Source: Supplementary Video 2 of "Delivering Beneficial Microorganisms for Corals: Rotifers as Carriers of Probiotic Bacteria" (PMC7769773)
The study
The authors test whether the small planktonic rotifer Brachionus plicatilis could be used to deliver a consortium of seven beneficial bacterial strains (five Pseudoalteromonas, one Cobetia marina, one Halomonas taeanensis) to the coral Pocillopora damicornis.

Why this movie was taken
It belongs to the coral-rotifer part of the work. A 10-cm nubbin of P. damicornis was placed in a 1-L aquarium of 0.22-µm filtered seawater at 25°C, stirred magnetically, and left for 20 min before about 20,000 washed rotifers, previously given the bacteria, were added. Living polyps on the colony are filmed in colour with a USB digital microscope. No fluorescent marker is described for this recording, and bacteria are not resolved at this scale. Single view; the 1 mm scale bar differs in length between the first and last frames, so the magnification changes. No clock is printed; the frame interval, playback speed and time since rotifer addition are not stated.

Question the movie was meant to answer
How do the polyps and the rotifers behave when they are together, and do they interact?

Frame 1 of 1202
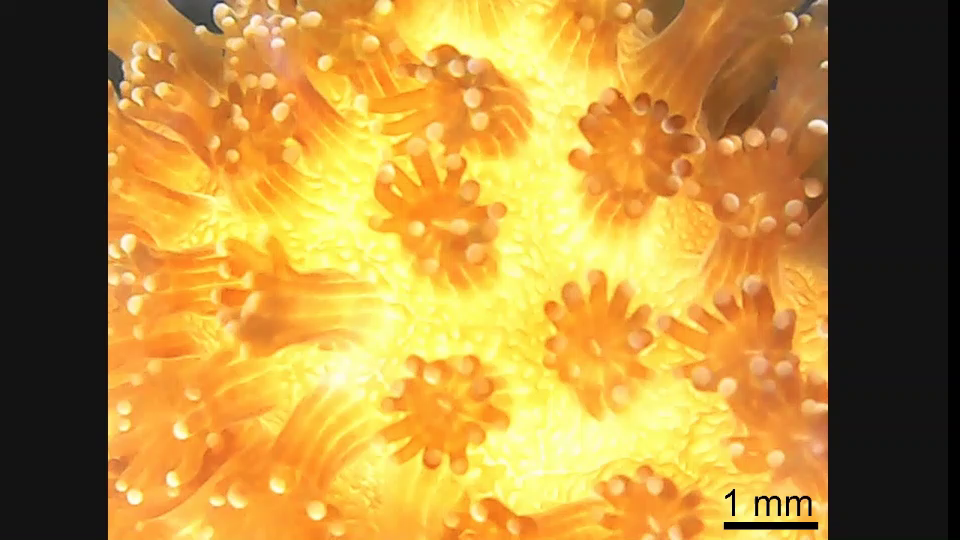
The colony is fully open and in a feeding-ready posture. Its polyps stand out on long columns with tentacles spread, as expected of undisturbed animals rather than ones withdrawn into their skeletal cups. Each polyp, about 1 mm across, is a hydrostat: closed-mouth seawater pressure in the gut cavity extends it, and muscle contraction shortens it. Lengthwise bands on the columns probably mark the internal mesenteries, which carry retractor muscle and digestive tissue. A ring of tentacles surrounds an oral disc with a small, pale, slit-like mouth, visible in several face-on polyps. The tentacles end in pale knobs, the acrospheres, which in corals are packed with stinging nematocysts. The darker polyp tissue probably owes its tone to photosynthetic algal symbionts, and the bright, pebbled coenosarc between polyps is the living sheet over the skeleton that links them.

Corals supplement symbiont sugars by catching zooplankton: contact and prey chemicals trigger stinging, then tentacles and cilia move food to the mouth. Brachionus, typically 0.1–0.3 mm long, is small enough to be swallowed, so the test is whether polyps capture these bacteria-carrying swimmers, ignore them or retract. I cannot identify a rotifer or a capture here, and a still cannot establish whether rotifers are already present.

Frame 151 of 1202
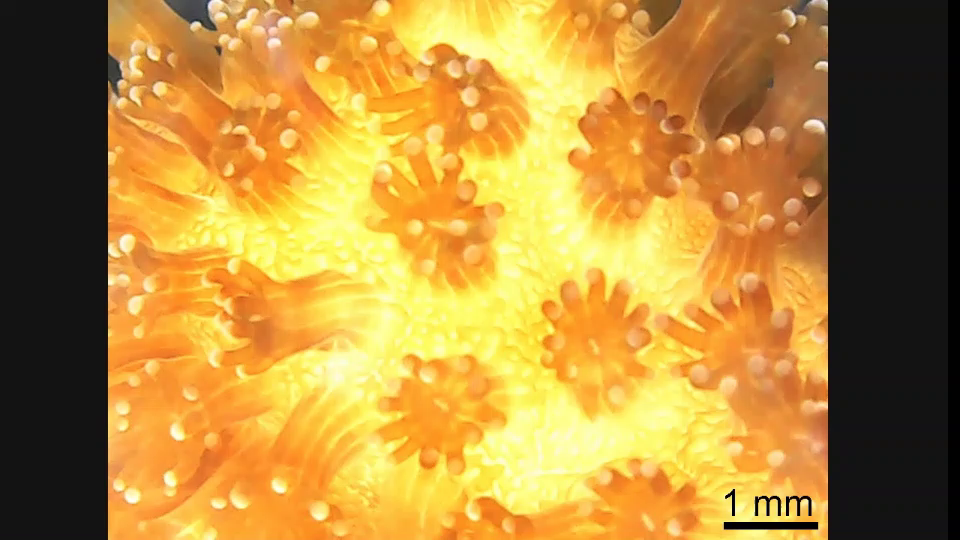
The polyps stay inflated and expanded, and a few side-viewed ones are re-aiming their crowns. The long polyp lying sideways at the colony's edge moves its tentacles quickly in the first 10 frames, then slowly flares them and exposes a pale slit, probably its mouth, while its column stays extended; a polyp above it regroups its tentacles. Such bending probably comes from uneven contraction of muscle around a fluid-filled gut cavity, with water drag from stirring a possible contributor. The face-on polyps barely move, and their tentacles remain spread, with no coordinated infolding toward the mouth.

Small, pale bodies come and go in the water beside and over the polyps, and are probably rotifers, although drifting particles cannot be excluded. One, about 0.1 mm long, crosses from beside a face-on polyp to the open, side-viewed crown next to it within about 40 frames, reaches the bases of its tentacles by about frame 90, and can no longer be picked out there. That crown stays open. Losing a small body against the tissue does not show that it stuck, and overlap in this view does not prove contact, so the lack of withdrawal does not yet show that polyps tolerate being touched.

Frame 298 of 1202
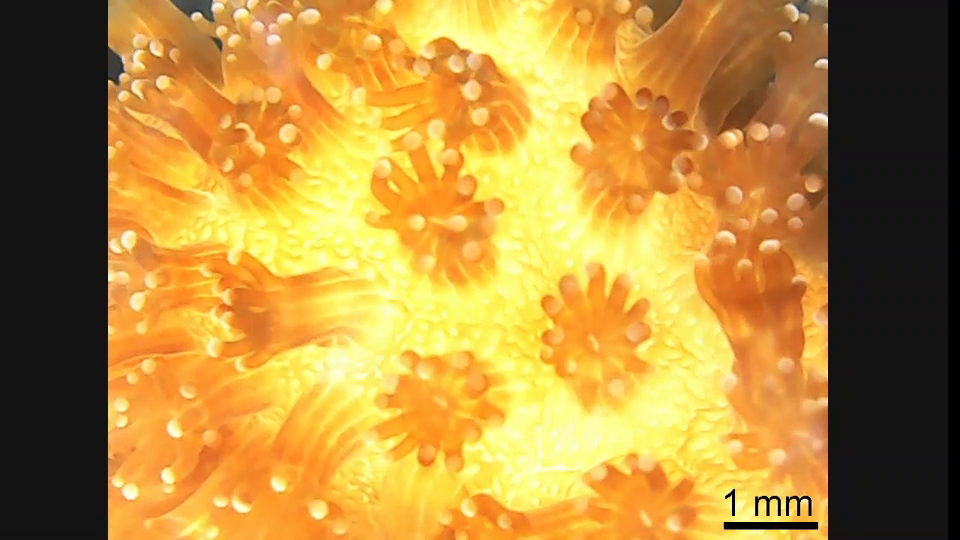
One polyp at the colony's edge now folds its crown in a prey-handling-like movement, the first coordinated infolding seen here. Its tentacles stay splayed until about frame 190. The uppermost tentacles then curl inward first, while the rest of the crown holds its place; within about 15 frames the whole crown swings upright, away from the neighbouring face-on polyp. More slowly, the polyp gathers its tentacles, and after about frame 275 they close into a cup that hides its mouth. The column stays long, so this is not a withdrawal into the skeleton.

Longitudinal muscle on the oral side of the tentacles probably bends them inward, and uneven column contraction then swings the crown. In other corals, touch plus prey chemicals drive such folding through the nerve net. The first tentacles to move lie where a small swimmer was last seen about 100 frames earlier, which hints at a local trigger. A pale spot lies among the curling tentacles, but it could be prey, an acrosphere or the mouth itself, so a rotifer capture is not established. Touch, water movement or spontaneous bending could also explain it. Adjacent polyps stay open, so the response is local and not a colony-wide alarm.

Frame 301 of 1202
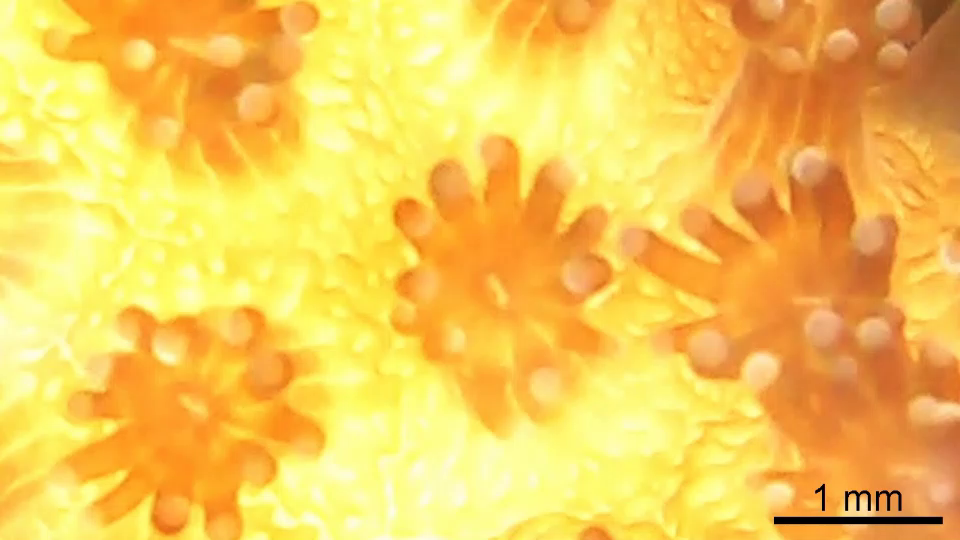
The same polyps are now seen twice as close across a cut, and the polyp that had folded has its crown open again, with tentacles splayed toward its face-on neighbour. This is almost certainly a replay and not a recovery: the whole scene matches the movie's first few frames far better than the moments just before the cut. Real reopening, with tentacle muscles relaxing and fluid pressure re-extending them, is therefore not shown. The printed scale bars differ by only about 1.7-fold, so lengths in the two views disagree by about a fifth and should be compared with care.

The closer view shows the face-on polyps relaxed, with spread tentacles and a narrow, pale mouth slit at the centre of the oral disc. None is folding or visibly swallowing. Acrospheres, the stinging tips, measure roughly 0.2 mm, about the size of a Brachionus, so size alone cannot separate prey from a tentacle tip. No rotifer is identifiable on the open crown, so the trigger for the fold remains unknown.

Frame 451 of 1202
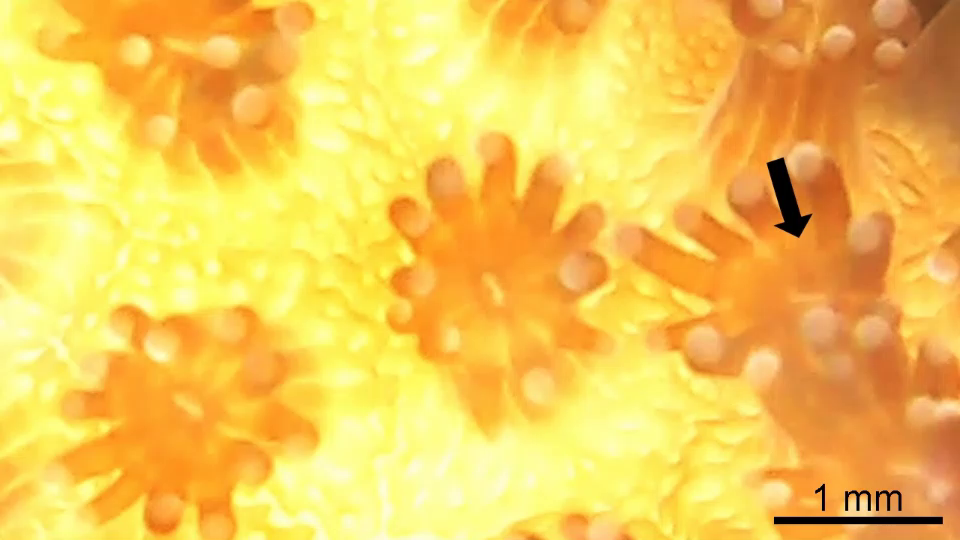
A swimmer, probably a rotifer, arrives at the open crown of the polyp that folded earlier. It is visible in places as a compact pale body just ahead of the authors' moving arrow, about 0.1 mm long, and the same body follows the same course, unmarked, in the opening wide view. It starts below the face-on polyp, skirts its lower tentacles at about 0.8 mm per 25 frames, and crosses the gap at up to 1.6 mm per 25 frames. At the neighbour's upper tentacles it slows to about 0.4 mm and turns back toward the oral disc. After about frame 400 the body is lost against the tissue, and the marker creeps on at 0.2 mm and then about 0.05 mm per 25 frames.

Brachionus swims by beating its ciliary corona, so this slowing could mean capture by nematocysts, sticky spirocysts or mucus. It could equally be swimming in depth, or slower water near the polyp. The coral's own cilia can drive surface flows above 1 mm/s (PMC9723675), so part of the path may be transport.

The polyp has not responded: its tentacles stay splayed and its column long. The face-on neighbour only dips one tentacle and raises it again as the swimmer passes, and does not fold. Proximity alone therefore does not trigger folding. Because this replays the opening clip, the marked animal is a plausible trigger for the fold seen there, but contact is unproven.

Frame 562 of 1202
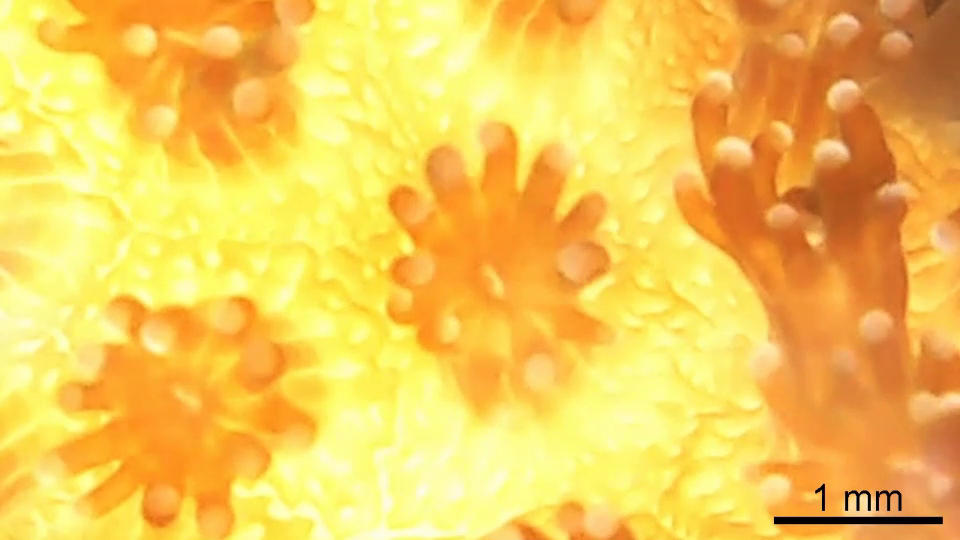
The polyp beneath the marker now makes a fast local feeding-type response, the strongest sign yet that it detected a rotifer. The authors' marker creeps another 0.2 mm over the oral disc and stops by about frame 472, some 0.3 mm from what is probably the mouth slit, while the crown stays splayed for about another 18 frames. Then the upper tentacles, nearest the marker, curl inward first; within about 15 frames the whole crown swings upright, and it then draws more slowly into a cup. This is the fold seen before the cut, replayed at the same speed, and not a second response.

Arrest before folding suits prey held by nematocysts, adhesive spirocysts or mucus, with touch and prey chemicals then exciting the nerve net and tentacle muscle. Flexion starting in the nearest tentacles fits a local stimulus that spreads to the whole crown. The swimmer itself cannot be made out at its resting place, so its arrest relies on the marker. A pale spot deep in the cup becomes partly hidden as a tentacle rises across it, but it could be mouth, acrosphere or prey, so swallowing is not shown. The column stays long and neighbours stay open, which argues against a defensive withdrawal or a colony-wide signal.

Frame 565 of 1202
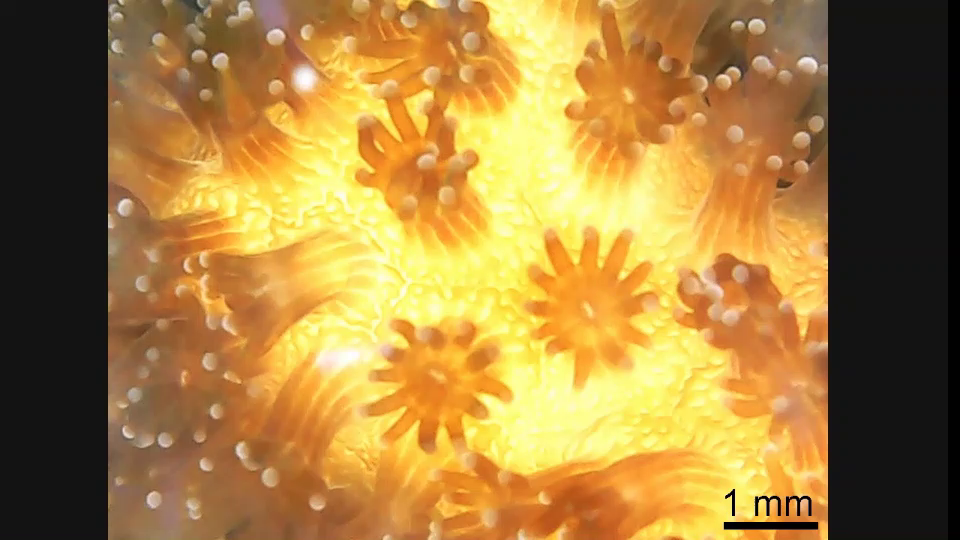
The polyp that folded is shown in a different posture after a cut back to the wide view. Its crown leans toward the face-on neighbour, with several tentacles curled and their acrospheres bunched over the oral disc instead of forming the upright cup. Because the cut hides the transition and the time gap is unknown, this could be a later stage of prey handling, a separate fold or a moment before the first one. It cannot be read as a rapid movement or a recovery.

Bunched tips are what tentacle flexion toward the mouth would produce, and in other corals this brings prey within reach of the mouth and its cilia. The pale patches among them could be overlapping acrospheres or a held rotifer, so ingestion is still unproven. The column remains long, and the two nearest face-on polyps keep their tentacles spread and mouths narrow, so the colony is still in feeding posture and this activity stays local. Blurred pale bodies over other polyps may be rotifers, but glare or debris is possible.

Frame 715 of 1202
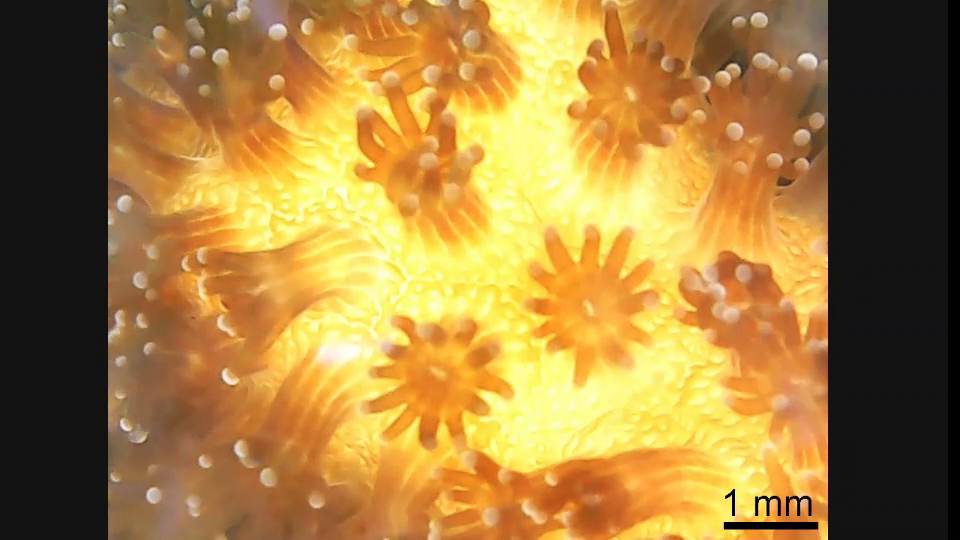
A second polyp now makes a fast crown movement, so the behaviour is not unique to the one that folded earlier. This polyp, at the opposite side of the view, first holds its tentacles spread around what is probably its slit-like mouth for about 100 frames. From about frame 671 several acrospheres curl in around the mouth while the crown stays in place; about 10 frames later the crown tips outward, carrying the tips to the far side and hiding the mouth. By the last frame several acrospheres are crowded there.

Tentacle flexion followed by uneven contraction of column muscle would gather and then tip the crown in this order. A touch or sting discharge is now a reasonable trigger. A small pale body, probably a rotifer, crosses the crown from about frame 590, and from about frame 660 a faint pale spot rests close beside the mouth slit until the tentacles move. Contact is not resolved in this blurred foreground polyp, so spontaneous bending remains possible. A larger, blurrier body, probably higher in the water, passes over the mouth just before and brings no immediate reaction. Steady stirring is less likely, because adjacent crowns hardly shift.

The earlier folder keeps its tentacle tips bunched throughout, which suits prolonged prey handling but equally a resting pose. The face-on polyps stay open, so each polyp still appears to act independently, without a spreading alarm.

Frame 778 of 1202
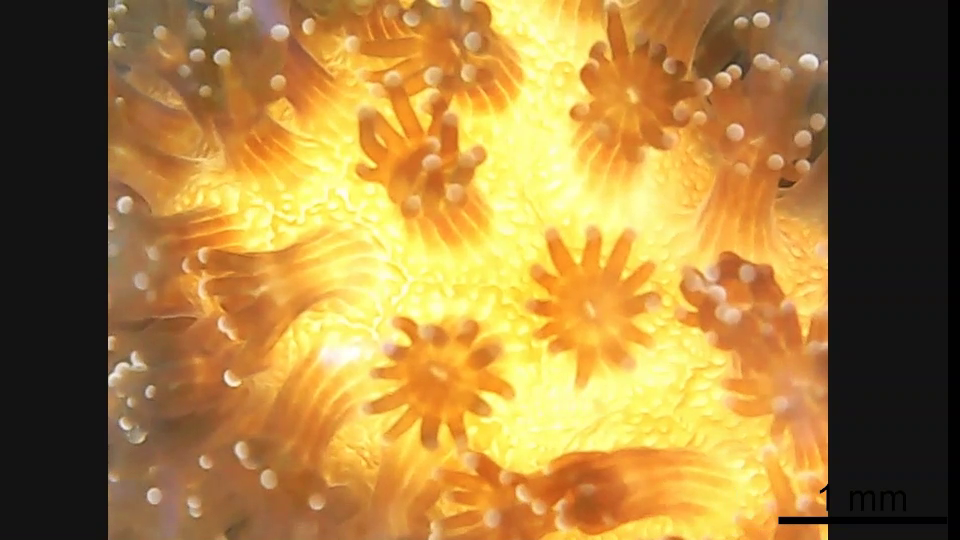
The polyp at the colony's edge, the same one that had just tipped its crown, makes a further gathering of its tentacles. Over roughly the first 30 frames, several acrospheres travel about 0.5 mm and converge, while a sharp margin, probably the side of the bending column, comes into view. After that the tips only edge closer into a tight clump. Tentacle curling, a fast crown swing and then slower gathering is the order of the earlier fold too, and suits early tentacle flexion, quick contraction on one side of the column, and then sustained tentacle flexion.

The shared pattern hints at a common feeding motor programme. The body that had rested beside the mouth before the fold makes a prey trigger plausible, but this crown is out of focus and its mouth is now hidden, so capture remains a guess and spontaneous bending is possible.

The first folder still holds its tips bunched, more than 200 frames since the wide view returned, and shows no swallowing or release. The face-on polyps stay spread, so there is still no sign of a spreading alarm.

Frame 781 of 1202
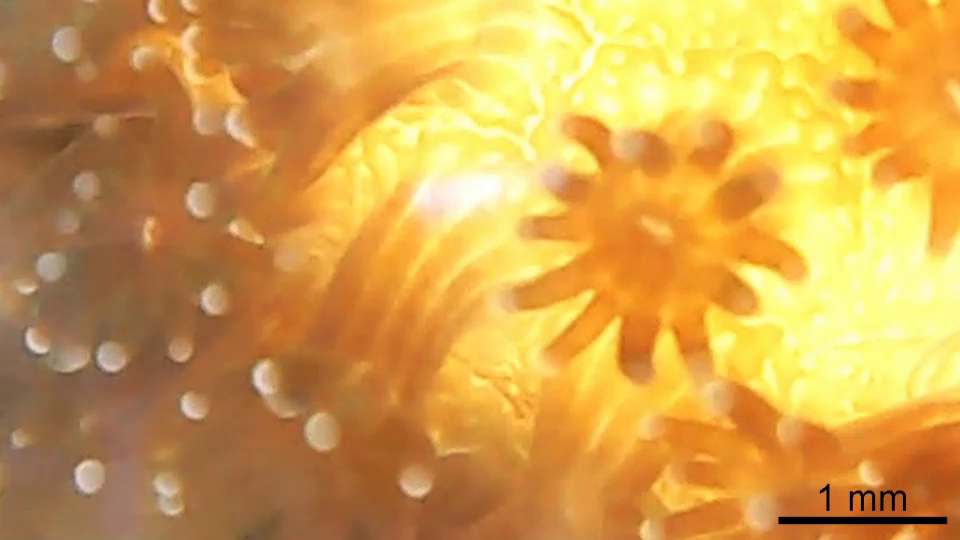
The edge polyp that had just gathered its tentacles now has an open crown, shown twice as close across a cut. Its acrospheres form a loose ring roughly 1 mm across, and a bright slit, probably its mouth, is exposed where the tips had been clumped. A polyp could regain this pose by relaxing its tentacle and column muscles while gut fluid re-extends them, but three frames of continuous time are too few. The scene closely matches the start of the wide clip, so this is almost certainly a replay of the time before this polyp's fold, as it was for the first folder, and not evidence of recovery or release.

The face-on neighbour keeps its tentacles splayed and its mouth a narrow slit, so it shows no handling or obvious swallowing. No small body rests beside the edge polyp's mouth yet, so the probable rotifer seen there just before the fold in the wide clip has still to arrive. The first folder is now out of view, leaving the fate of any prey it held unresolved.

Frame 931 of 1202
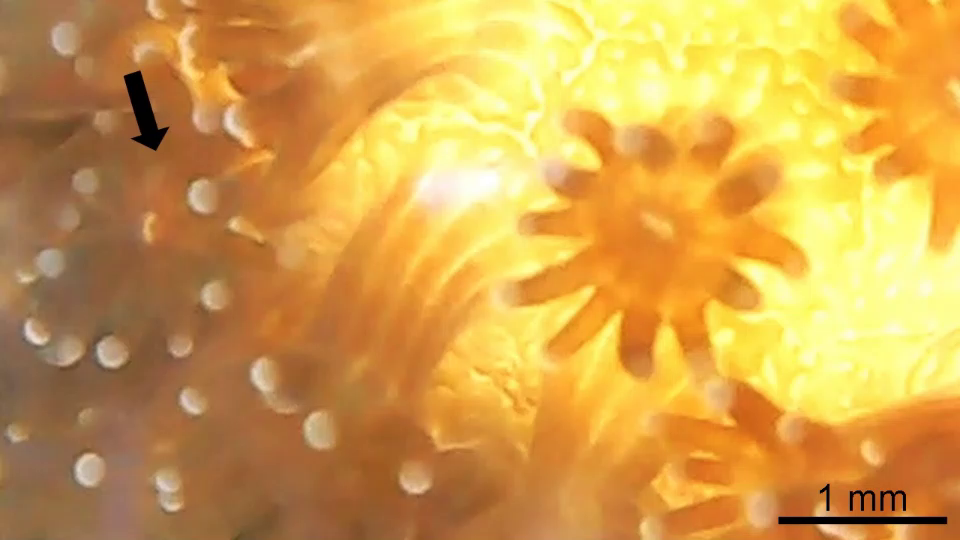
A small swimmer, probably a rotifer, now moves in over the open crown of the edge polyp and turns toward its mouth. It shows as a compact pale body just ahead of the authors' arrow, 0.13–0.18 mm long and about 0.1 mm wide, close to the roughly 0.17-mm rotifer in the study's other movie. The same body takes the same path, unmarked, in the wide clip. It crosses the crown's outer part at about 0.6 mm per 25 frames, slows to 0.35 and then about 0.2 mm, and bends inward, ending 0.35–0.4 mm from the probable mouth slit. This replay runs at about half the speed of the wide clip, so the original rates were about twice these.

The turn could be steering by the rotifer's ciliary corona, local flow over the oral disc, or a first hold by mucus or nematocysts. Continued movement argues against firm capture so far.

The polyp has not responded: its acrospheres keep their open ring and its mouth does not visibly widen. As with the first folder, nearness alone is not enough to trigger folding. The fold in the wide clip now has a plausible prey trigger, though contact is unproven.

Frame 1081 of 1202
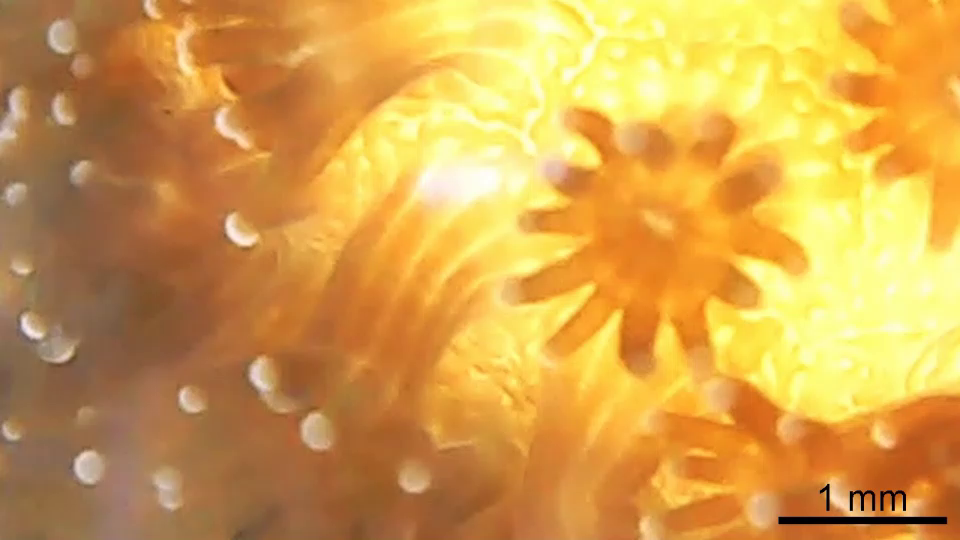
The edge polyp now folds over the marked swimmer, giving the movie's second arrival-then-fold sequence. The swimmer slows from about 0.25 to 0.15 mm per 25 frames and comes to rest by about frame 975 as a faint pale spot about 0.1 mm across, centred roughly 0.14 mm from the mouth slit. It stays there for about 20 frames with the crown still open. Several acrospheres then curl in around the mouth between about frames 995 and 1010, while the crown holds its place. From about frame 1025 the crown swings outward, blurred by speed, and the mouth disappears as the column's flank comes into view. By the end of this interval the movement has slowed. This is the earlier fold replayed at half speed, and prey now looks a likelier trigger than spontaneous bending.

Tentacles flexing before the crown tips suggests a local response at the oral disc, followed by one-sided column contraction. Probably mucus, cilia or nematocysts held the rotifer, and touch plus prey chemicals excited the nerve net. A larger, blurrier body passes over the mouth between about frames 960 and 970; being out of focus, it was probably above the disc. Tentacles first move about 25 frames later, so it is a less likely trigger but cannot be excluded.

The folding hides the mouth, so swallowing is not shown. The face-on neighbour stays spread, as expected of local feeding rather than alarm, although the authors chose which encounters to mark.

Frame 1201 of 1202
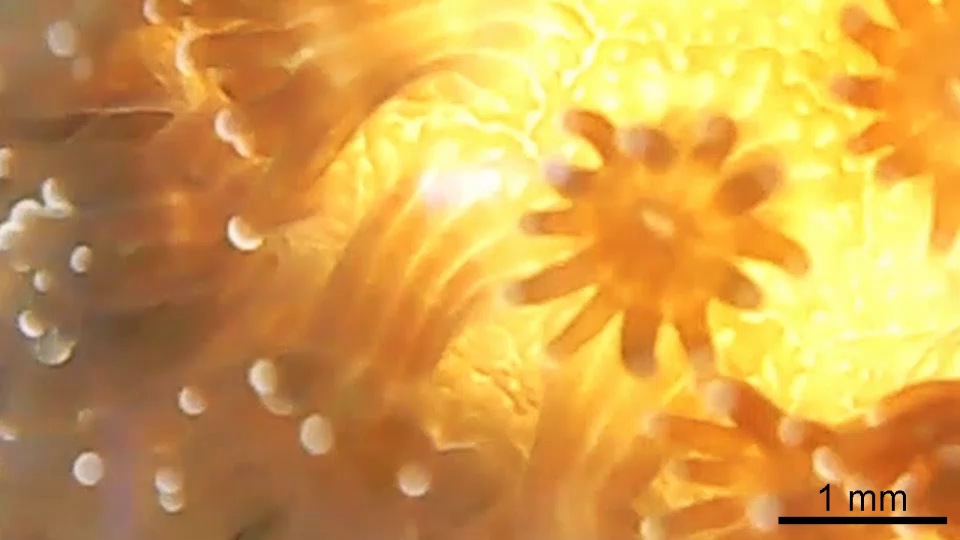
The edge polyp completes its feeding-type fold and holds it to the end of the movie. In about 40–60 frames, several acrospheres travel roughly 0.4 mm and crowd together while the column's flank and its lengthwise bands come into view. The clump then only creeps outward. This matches the wide-view sequence, replayed at half speed, so speeds should not be compared directly between clips.

After tentacle curling and the crown swing, this sustained tentacle flexion would press a trapped rotifer toward the mouth. In another stony coral, prey-catching tentacles carry cilia that help deliver food to the mouth (PMC7430897). Here the mouth stays hidden, so ingestion is not shown, nor is escape or rejection.

The central neighbour remains open with a narrow mouth. The polyp below it keeps drifting slowly, its tentacle tips shifting only about 0.1 mm over this interval, with no sudden response to its neighbour's fold. Rotifer arrival thus precedes local folding in two marked encounters without colony-wide withdrawal; transfer of bacteria remains untested here.

